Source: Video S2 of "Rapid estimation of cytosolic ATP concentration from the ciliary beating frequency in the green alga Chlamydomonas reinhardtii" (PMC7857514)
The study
The authors work with the two-ciliated, single-celled green alga Chlamydomonas reinhardtii. They use "cell models": cells whose membranes are removed with a nonionic detergent (0.1% Igepal CA-630), so the cells are dead while the inner structure of the cilia (axoneme) is kept. ATP can then be supplied from outside at known concentrations, in buffers of different composition, to examine how it relates to ciliary beating.

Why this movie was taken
It is one of four movies of wild-type cell models at different ATP concentrations (0.2, 0.5, 1.5 and 2.0 mM). This one has 0.5 mM ATP plus 0.025 mM ADP, in a buffer with 15 mM Mg2+. It is a single panel of many cell models, with no fluorescent marker described; bright objects on a dark background suggest dark-field imaging, which the paper uses elsewhere. Frame interval, playback speed and scale are not stated, and no clock or scale bar is visible.

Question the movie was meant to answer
Do the cell models move at this ATP concentration, and if so, how and what fraction of them?

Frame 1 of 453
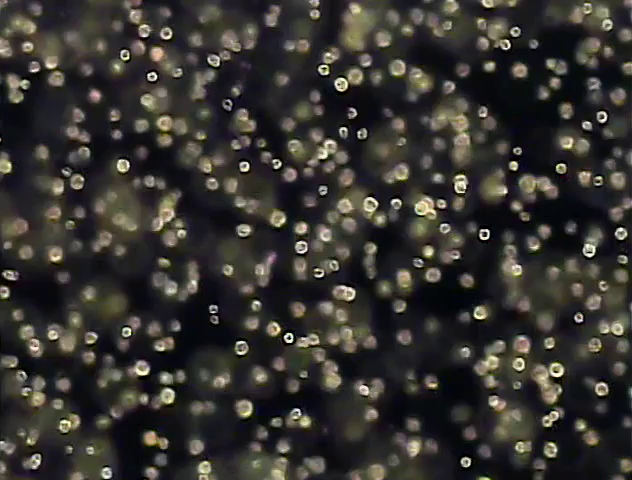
These are dead Chlamydomonas "ghosts": detergent has stripped the membranes, but each cell body should still carry two axonemes, the microtubule-and-dynein cores of its cilia. In a living cell, dyneins hydrolyse cytosolic ATP to slide neighbouring doublet microtubules. Structural links and regulatory complexes turn that sliding into bends, and the two cilia pull the cell forward in a breaststroke-like beat. Without a membrane the cell can neither hold nor usefully control its own ATP pool, so the axonemes run on what the buffer supplies: here 0.5 mM ATP, largely complexed with the abundant Mg2+ as the dynein substrate, plus a little ADP. In earlier work on such models, beat frequency rises with ATP and then saturates. The test here is whether this intermediate dose lets models swim, and how many of them.

Hundreds of cell bodies scatter light as rings with darker centres, so their outer boundaries, probably the cell walls, have largely kept their round form through extraction. Many others are blurred at other depths, so the population occupies a layer of fluid, while a few touch in pairs or small clusters. The cilia are not resolved, so beating must be inferred from displacement of the bodies. One still cannot separate swimmers from inactive models.

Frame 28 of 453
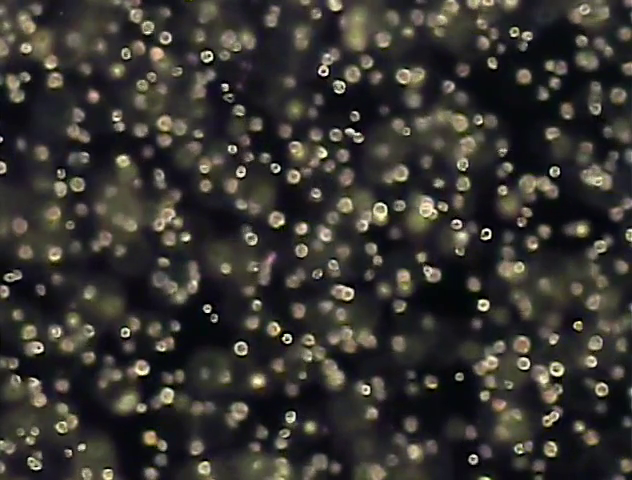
Many of these ghosts are already swimming, and most that move are turning, so 0.5 mM ATP is enough to drive propulsive axonemal beating in a good part of the population. Of the bodies that can be followed through these frames, about a third shift by at least half a body width, and more than thirty turn through over three-quarters of a loop, some clockwise and some counterclockwise. One model that overlapped a neighbour right of centre simply leaves it, ending more than a body width away while the neighbour stays put. Others barely shift, including small clusters, so bulk flow or stage drift cannot explain the movement, and passive jitter would not give such persistent, individual paths.

Underneath, dyneins on the moving models are probably cycling through the added ATP and turning sliding into bends. Turning fits unequal thrust from the two axonemes, perhaps because one was damaged or lost, or responds differently to the buffer's calcium. In other work, cells with a single cilium rotate with little translation (PMC12053360). The still models may lack functional axonemes, be stuck, or beat without net propulsion.

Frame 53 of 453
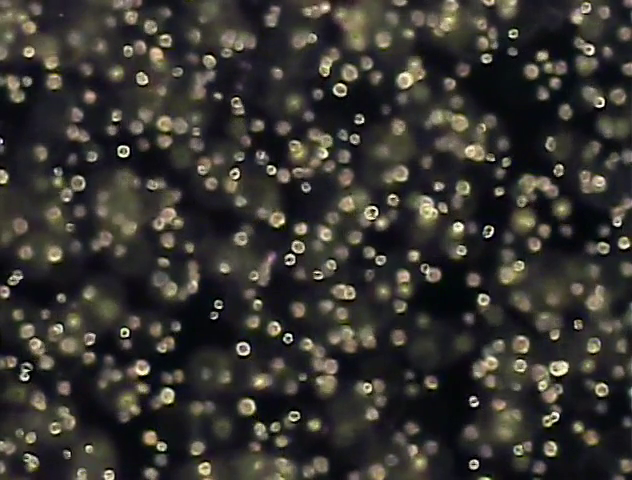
The active axonemes keep beating at this ATP level, but in some models their thrust turns the body instead of carrying it away. Beside a blurred, nearly fixed neighbour at the right, one small ghost makes an almost closed loop not much wider than a cell body and returns close to its start. Another model near the lower right follows a bending path until it abuts a neighbour, while many around them hardly move. Independent paths like these strengthen the case for self-propulsion over flow.

The looping supports the earlier idea of unequal thrust: probably one axoneme is lost or impaired, or the two, which in other work differ in intrinsic beat frequency and calcium response, are unbalanced. Tethering could also confine a path. In a ghost, such turning needs no membrane signalling; the axonemes and buffer set it. A swimming fraction based on net displacement alone would therefore undercount motile models.

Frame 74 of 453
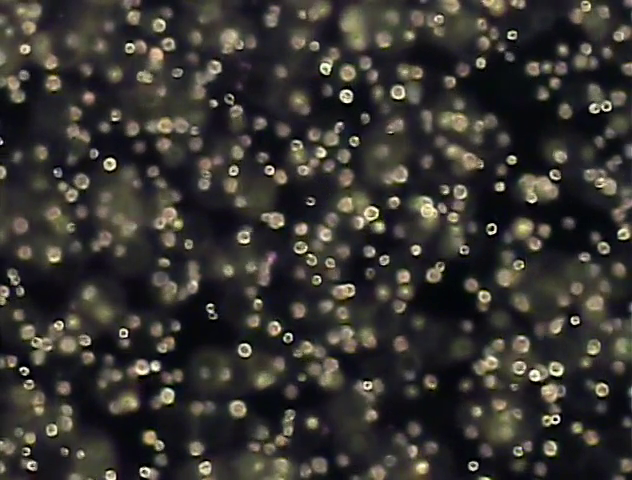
The active axonemes are still driving sustained circling, so the added ATP continues to support dynein cycling and bending. On the right, one ghost completes about one small loop in roughly 17 frames beside a slowly shifting, less sharply focused neighbour. Another, to its lower left, swings left and then curves back right, while a third arcs around the underside of a blurred cluster. The first two turn clockwise and the third counterclockwise, which a shared fluid vortex would not readily produce. Near the upper right, another model comes into focus and stops close to a stationary body, showing that some paths also run through depth.

Repeated turning fits a lasting thrust imbalance between the two axonemes better than occasional stumbles. Opposite senses could mean that different axonemes dominate, or that bodies face opposite ways; unresolved cilia leave this open. Many models still barely move, so viable axonemes probably remain unevenly distributed across the population.

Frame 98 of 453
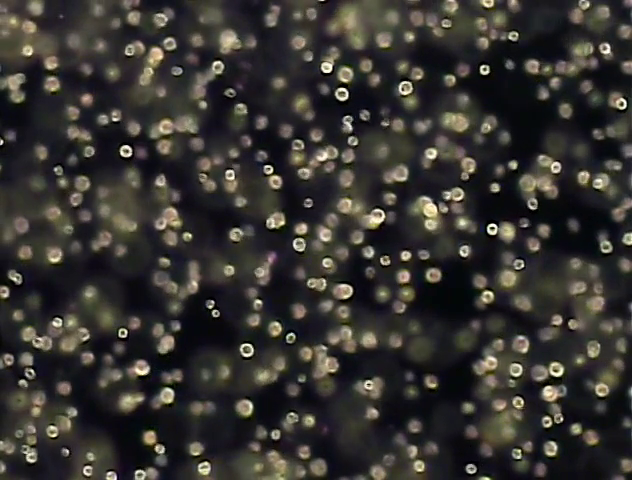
Steady axonemal thrust keeps several ghosts turning in the same sense as before, so each probably has a lasting mechanical imbalance. At the right, the clockwise circler repeats its small loop in about 17 frames while its blurred neighbour slides past by roughly a body width. That makes tethering to this neighbour unlikely, though attachment elsewhere remains possible. The ghost beneath the nearby cluster traces most of a counterclockwise loop, at a rate of about 28 frames per turn. Differences in beat frequency, waveform or drag could explain the unequal rates, since both models share the same bath ATP.

Near the upper right edge, one ghost swims around its contacting partner and out of view. The partner shifts about a body width with it, then nearly stops after they separate, suggesting it was passively dragged by contact or local flow. Displacement alone can therefore also overcount swimmers. Many models still hold position.

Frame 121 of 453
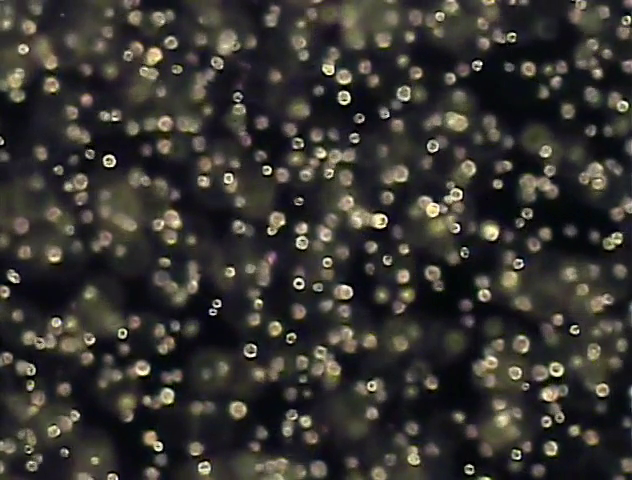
The added ATP still powers steady circling, and most turning models keep their handedness and rate, as a lasting thrust imbalance would predict. At the right, the clockwise circler again takes about 17 frames per loop while its neighbour moves farther off. The counterclockwise ghost beneath the nearby cluster traces most of another loop, but ends slightly displaced, so it is not rigidly anchored. Near the upper right, a small ghost closes a counterclockwise loop in roughly 23 frames, adding another turning model.

On the left, one model travels over a body width, then slows almost to a stop. This is the end point of a to-and-fro path it has followed since the start, returning to the same side about every 40 to 45 frames, so the stop looks like a turning point and not a pause in beating; it is probably a loop seen nearly edge-on. Left of centre, a touching pair rotates about its shared middle, as would happen if one attached member beats off-axis. Many models remain nearly still.

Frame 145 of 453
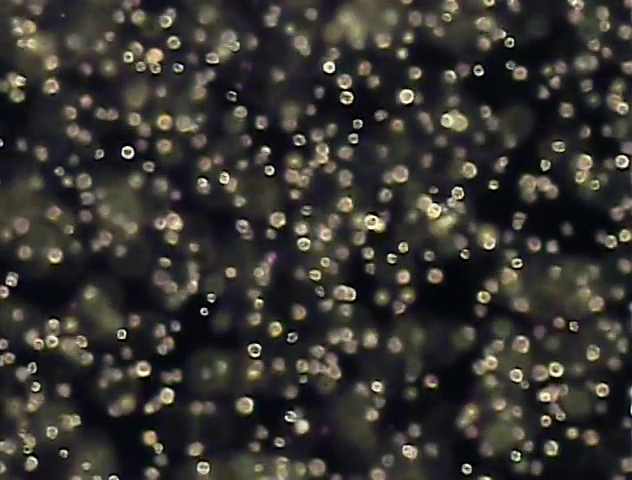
The supplied ATP continues to drive repeating loops, and some now show their tilt in depth. The circler at the right keeps its 16–17-frame rhythm, but its loop flattens until it shuttles almost along a line. Its axonemes have not changed pace, so the likelier reading is that the plane of the loop is turning edge-on; its slow drift again makes rigid anchoring unlikely. Right of centre, one ghost follows a gently bent path for about two body widths, sharp throughout, until it meets a blurred stationary pair, then fades and heads back. It has swung to this side about every 32 frames since early in the movie, so this leg is probably the in-focus half of a tilted loop and not a straight swim. Near the upper right, the small counterclockwise ghost closes another loop in roughly 23 frames, while the one beneath the cluster arcs over and back down to a neighbour.

The touching pair left of centre now opens a visible gap. This weakens my suggestion of firm attachment; loose contact, or fluid coupling between close bodies, fits better. On the left, the to-and-fro model makes its return stroke and again nearly stops at the far end. Many others remain almost still, so greater functional loss in some ghosts is still a likely explanation.

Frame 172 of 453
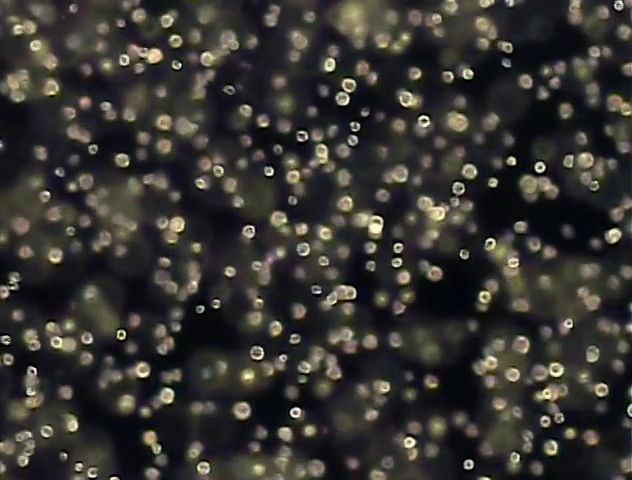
The axonemes are still beating, with no clear sign that ATP is running low: the small counterclockwise ghost near the upper right closes another loop in about 23 frames. The right-hand circler also keeps its 16–17-frame rhythm, but its narrow loop has reopened in the opposite sense: once clockwise, it now turns counterclockwise, while its former neighbour moves more than a body width away along a curve. Unchanged pace through a flattened phase fits a loop whose plane has tipped past edge-on, so that we now see its other face. Handedness in projection therefore cannot show which axoneme dominates.

Right of centre, the ghost that sweeps back every 32 frames or so pulls clear of a blurred, stationary body, covering about two body widths on a shallow arc. It moves slowly at first, then faster, as expected where a tilted loop turns through depth; release from drag is not needed. On the left, the to-and-fro model crosses over a body width again and then bends back. At the far right, one ghost swims in over a nearly stationary neighbour and stays there. Motile models therefore join and leave apparent pairs, so still pairs cannot simply be scored as inactive.

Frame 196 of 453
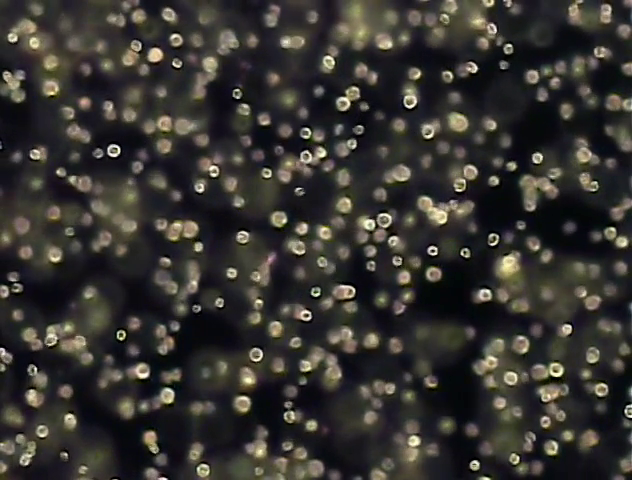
The added ATP still sustains thrust in part of the population, with no visible slowing overall. Just below centre, one ghost pulls away from a cluster and swims about two body widths on a nearly straight path, probably with well-matched axonemes. Left of it and higher up, another slides slowly through about a quarter turn around a neighbour that hardly moves. The turn could come from contact or fluid coupling, or simply from the swimmer's own curved path.

On the left, the to-and-fro model advances, then turns back past its start. In living cells, a persistent nonplanar beat makes the body roll, and unequal drive from the two cilia then gives a helical path (PMC7617974). Closed loops that stay in place suggest that the turning here greatly outweighs forward travel along any helix.

Right of centre, the repeating ghost fades on the way over, comes into sharp focus, lingers, then moves about two body widths back, one cycle of roughly 32 frames after its last crossing. It is sharp in one direction and blurred in the other, so it circles through depth, and flat tracking would understate its speed. Many others barely move.

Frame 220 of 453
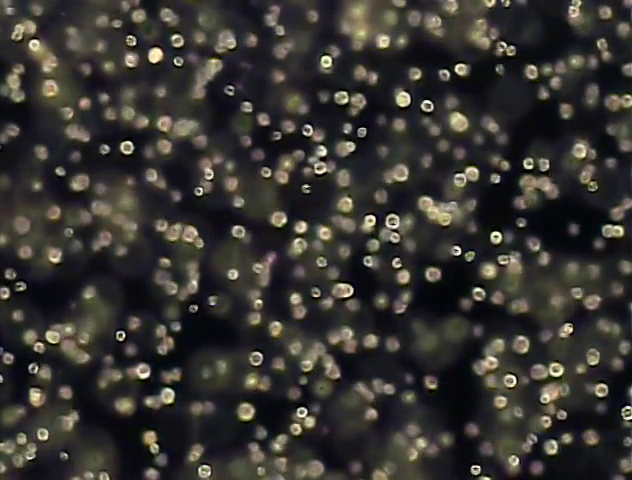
The supplied ATP still drives regular turning, and two more ghosts near the centre now show it. One small model traces a clockwise loop about two of its own body widths across in roughly 22 frames. Another, just above and to its right, also turns clockwise, but more tightly, shifting by less than a body width. Different loop sizes in the same bath suggest that the ratio of forward thrust to turning torque varies between ghosts, probably with the condition of each axoneme pair. The smaller movement could also reflect partial attachment.

To their upper right, another ghost blurs as it moves about two body widths along a shallow arc, then sharpens as its in-plane motion slows. A path through depth explains this more simply than a drop in dynein activity, although weakening thrust remains possible. Many other models barely move, and the circlers' continued motion argues against general ATP exhaustion.

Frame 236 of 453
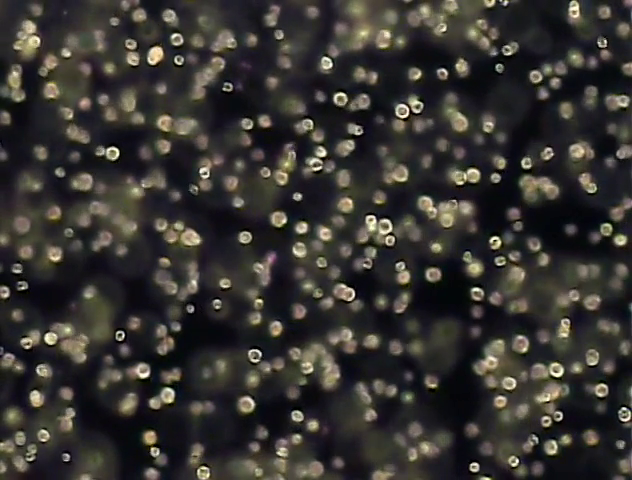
The ATP supply still drives axonemal beating, and several swimming ghosts are now converging on neighbours. Above and right of centre, one slides steadily about a body width toward another, which shifts at right angles while sharpening, and they nearly touch. Near the centre, a larger ring closes on a smaller body that barely moves, and on the left a third ghost advances about a body width toward a small neighbour. Chance encounters in this crowded layer are enough to explain such meetings. Membrane-dependent contact signalling should be lost, and fluid coupling could add to the movement.

Right of centre, the ghost that repeats its crossing about every 32 frames travels nearly straight for about two body widths, then slows, hooks back clockwise and blurs. It has turned at this end at the same interval before, so the hook is part of a regular loop tilted through depth, not a failure of dynein or a new change in balance. The two central circlers continue clockwise, the upper one still within less than a body width, which supports persistent turning bias. Many other models hardly move.

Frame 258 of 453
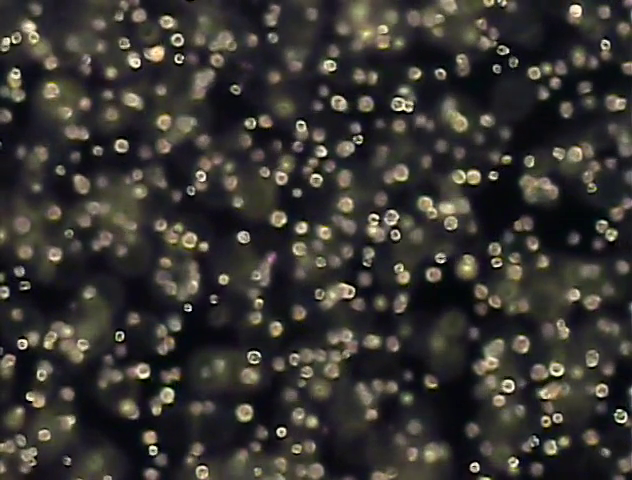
The added ATP keeps the axonemes supplied: the lower central circler completes another clockwise loop in about 22 frames, matching its earlier rhythm. Above and to its right, a small ghost follows about half of a tighter clockwise loop.

The ghosts converging above and right of centre have now met. They stay together, turning about 30° clockwise while both drift roughly half a body width. Continued beating by either could drive this, through contact or close-range fluid coupling. Near the centre, two neighbours one above the other follow similar counterclockwise arcs, keeping nearly constant separation, while the body beside them barely shifts. One may be dragging the other, so two moving bodies need not mean two active axoneme pairs.

Right of centre, the ghost with the 32-frame cycle returns out of focus, sharpens beside a blurred body, lingers, then pulls away, fastest at the end. The same delay came at this end of its earlier crossings, away from that body, so it marks the turn of a tilted loop more simply than release from drag. Many others remain nearly still, so the response stays uneven.

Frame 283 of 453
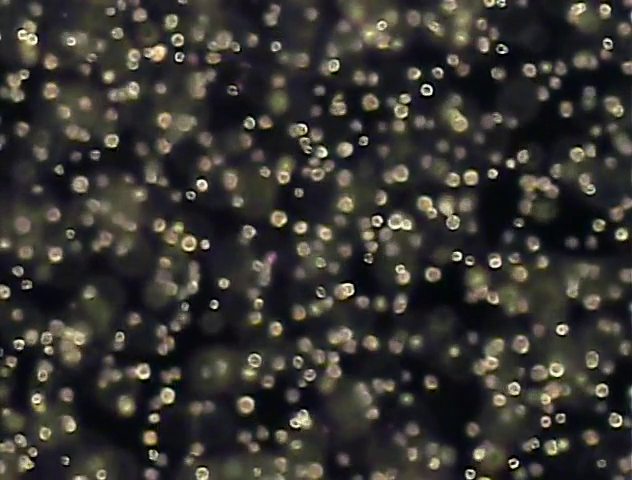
The added ATP still powers enough beating for one ghost to break away from a partner. In the pair that met above and right of centre, the smaller model swings about 60° counterclockwise around its neighbour within some 8 frames, then pulls off along a nearly straight path until their centres lie about two body widths apart. The neighbour shifts only slightly, so the leaver probably supplied most of the thrust. The pair's earlier turn was clockwise. That reversal and the clean separation argue against firm attachment; sliding contact or close-range fluid coupling fits better.

Near the centre, the larger ring moves back around a small counterclockwise path, and its lower neighbour follows until they touch. The narrowing gap rules out a rigid link, though dragging by flow remains possible. The body on the ring's other side barely moves. Higher up, a small ghost completes most of a tight clockwise loop, again fitting a lasting thrust imbalance. Many others remain nearly still.

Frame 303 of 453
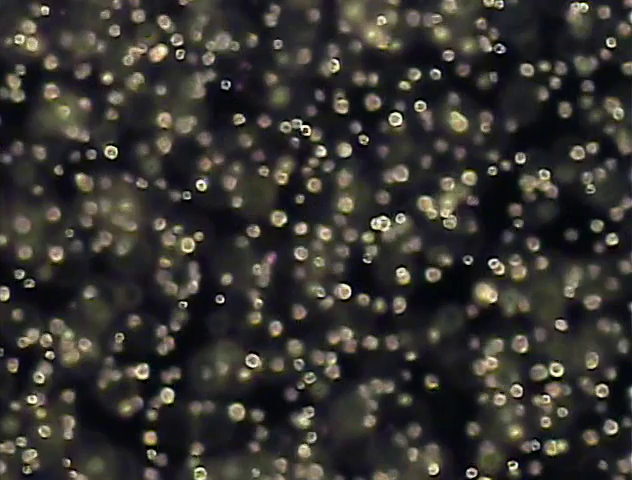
The supplied ATP still drives beating, and the active ghosts differ mainly in how they turn. The model that probably broke from its partner above and right of centre now bends smoothly clockwise, swinging from one heading nearly to the opposite within about a body width and a half. Its earlier straight exit was therefore only brief, and its axonemes now look unequally matched. Its former partner drifts about half a body width and sharpens.

Near the centre, the larger ring slides about a body width until it overlaps the nearly fixed body beside it. Its small follower makes its own counterclockwise arc and falls behind, opening a gap, so it probably beats independently and was not merely dragged.

Just below and to the right, the ghost with the 32-frame cycle makes its sharp crossing of about two body widths in roughly 10 frames, slows at the usual end, then blurs while moving back. So regular a repeat means a loop tilted through depth, with no loss of dynein activity. Many others remain nearly still.

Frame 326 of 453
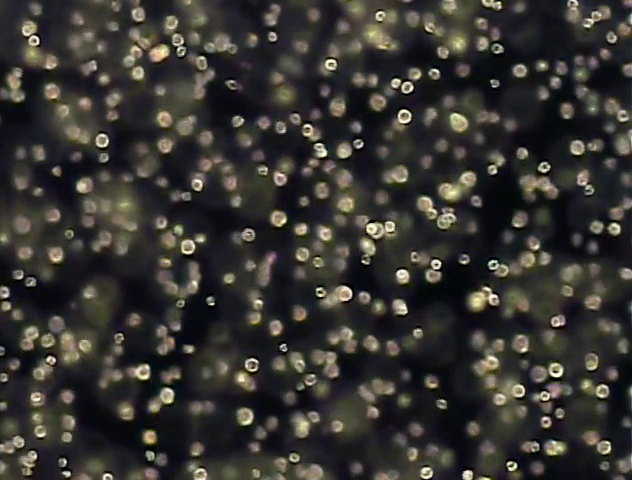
The supplied ATP still sustains thrust, and one recent straight swimmer now looks like a circler. The ghost that probably left its partner above and right of centre continues curving, turning through about half a clockwise loop until it nearly touches another body, which has drifted and sharpened. Its bend has now lasted across two intervals, so a lasting axonemal imbalance fits better than a brief deflection. Nearer the centre, a small ghost makes about two-thirds of a clockwise loop less than a body width across, at unchanged handedness.

Right of centre, the ghost with the 32-frame cycle comes back into focus beside an almost stationary small neighbour, hesitates, then moves away about two body widths. Its hesitation falls at the same point of each cycle, so the neighbour is probably not holding it; the body is swinging through depth at the end of its loop.

Near the centre, the larger ring dips away from the body it overlapped, blurs and partly returns, so they are not rigidly joined. Another small ghost closes steadily on them. Many models remain nearly still.

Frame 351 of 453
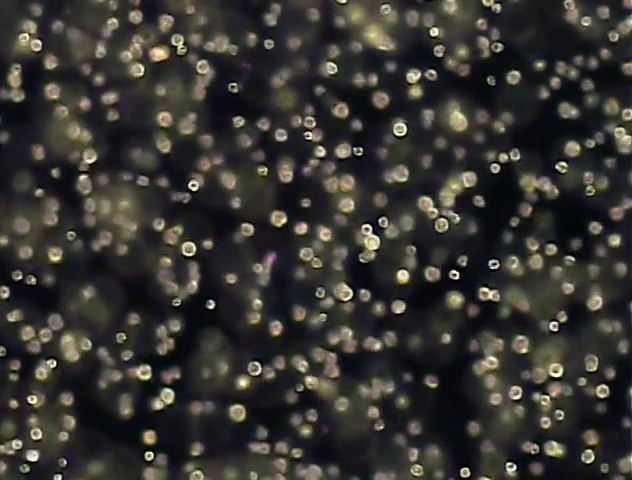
The added ATP is still sustaining beating, and the active axonemes still produce anything from long runs to tight turns. The longest runs of this interval are both below centre: two ghosts, one on each side, each travel four to five body widths on gently bent paths. Just below centre, a smaller ghost swims almost straight for about three average body widths, then blurs as its in-plane motion slows; it probably tilts through depth. Such paths need well-matched axonemes, or enough body rolling to cancel a turning bias.

Near the centre, the larger ring carries its counterclockwise path over its nearly fixed neighbour and out below it, so contact does not hold it. The smaller ghost beside it makes a shallower counterclockwise arc; it could be self-propelled or partly dragged by local flow, though the body between them hardly shifts.

Below and to the right, a small ghost emerges from overlap with a stationary ring, crosses a blurred body, bends counterclockwise and fades. Another runs past a blurred body and then turns back clockwise. Both turns fit unequal thrust, but intervals this short cannot show whether the bias lasts. Many other models barely move, so the response remains uneven.

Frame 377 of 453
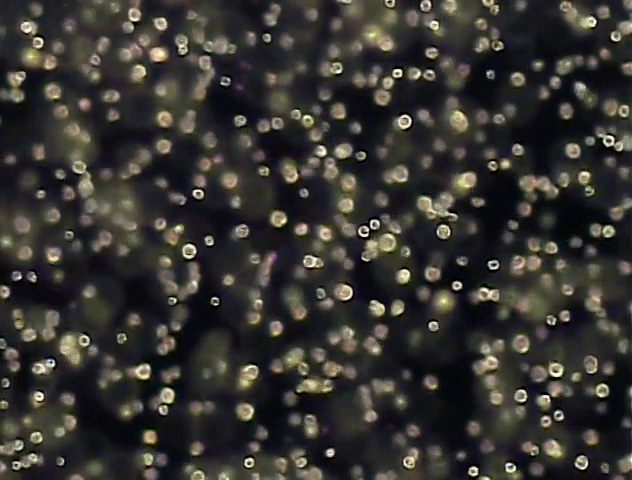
The supplied ATP still drives steady beating: near the centre, the lower circler closes another clockwise loop in about 22 frames, the same rhythm noted over 100 frames ago. The tighter circler to its upper right follows roughly two-thirds of a clockwise loop less than a body width across. Between them and slightly higher, a small ghost swings right, up and back in a counterclockwise arc. Opposite turning among such close neighbours fits individual thrust imbalances, not a shared eddy.

Below them, the larger ring slides about a body width away from its nearly fixed neighbour, then slows and blurs, probably tilting through depth. Meanwhile the smaller ghost above it closes on that neighbour, bending slightly clockwise after its earlier counterclockwise arc. Their opposing motions weaken the idea that the ring drags it; self-propulsion fits better, though its changing turn suggests that turning bias is not fixed in every ghost. Many others barely move.

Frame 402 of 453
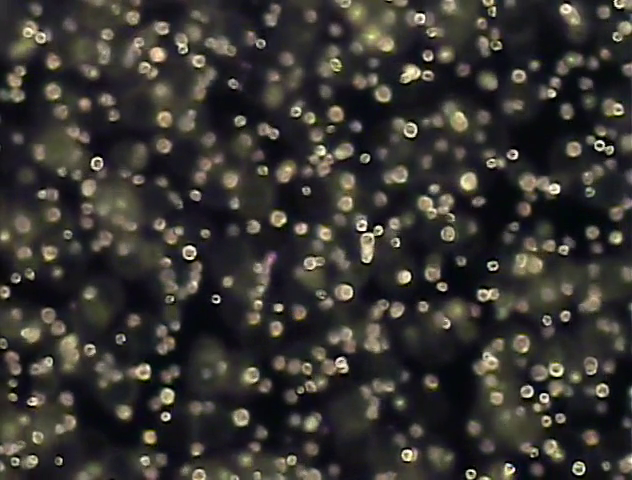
The supplied ATP still drives regular dynein cycling. At the right, just above two nearly fixed bodies, a small ghost closes a counterclockwise loop less than a body width across in about 17 frames, then begins another at the same pace. Such a small loop means that its thrust goes almost entirely into turning, through strong imbalance or partial attachment. At the left, a larger ghost pulls away from a blurred body along roughly half a clockwise loop, a wider turn that suggests milder imbalance.

Near the centre, two small close neighbours swing clockwise about each other by roughly 55° while the gap between them widens. That again rules out a rigid link and fits independent beating with fluid coupling. Below and to the right, the ghost with the 32-frame cycle travels left for about three of its own widths, then doubles back on schedule. It has kept that rhythm while its loop slowly drifted by several body widths, so its turning is built into its own axonemes and not set by any one neighbour or anchor. Many others remain nearly still.

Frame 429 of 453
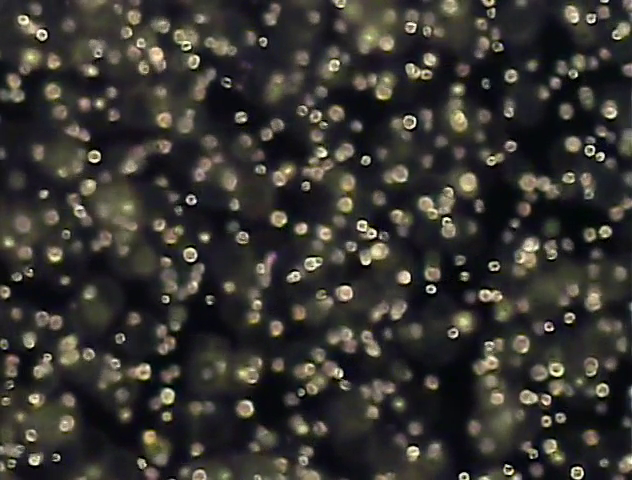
The supplied ATP still drives active beating late in the movie. Just below centre, one small ghost travels right, down and back left around most of a clockwise loop about two body widths across, at a steady pace. Passing another body clouds its final position. Right of it, a second model turns counterclockwise and reverses within the same bath, again fitting individual thrust imbalance.

Above that model, two small ghosts seem to cross and separate, one heading left and the other away to the upper right, where it speeds up. This suggests their fluid coupling is weak, though they may pass at different depths.

Left of centre, two small ghosts close up while turning about each other and travel together for roughly three of their own widths. Two beating models coupled through fluid could do this, but so could one swimmer dragging its partner, so this pair cannot be scored as two swimmers. Many other models still barely move, with no sign of late activation.

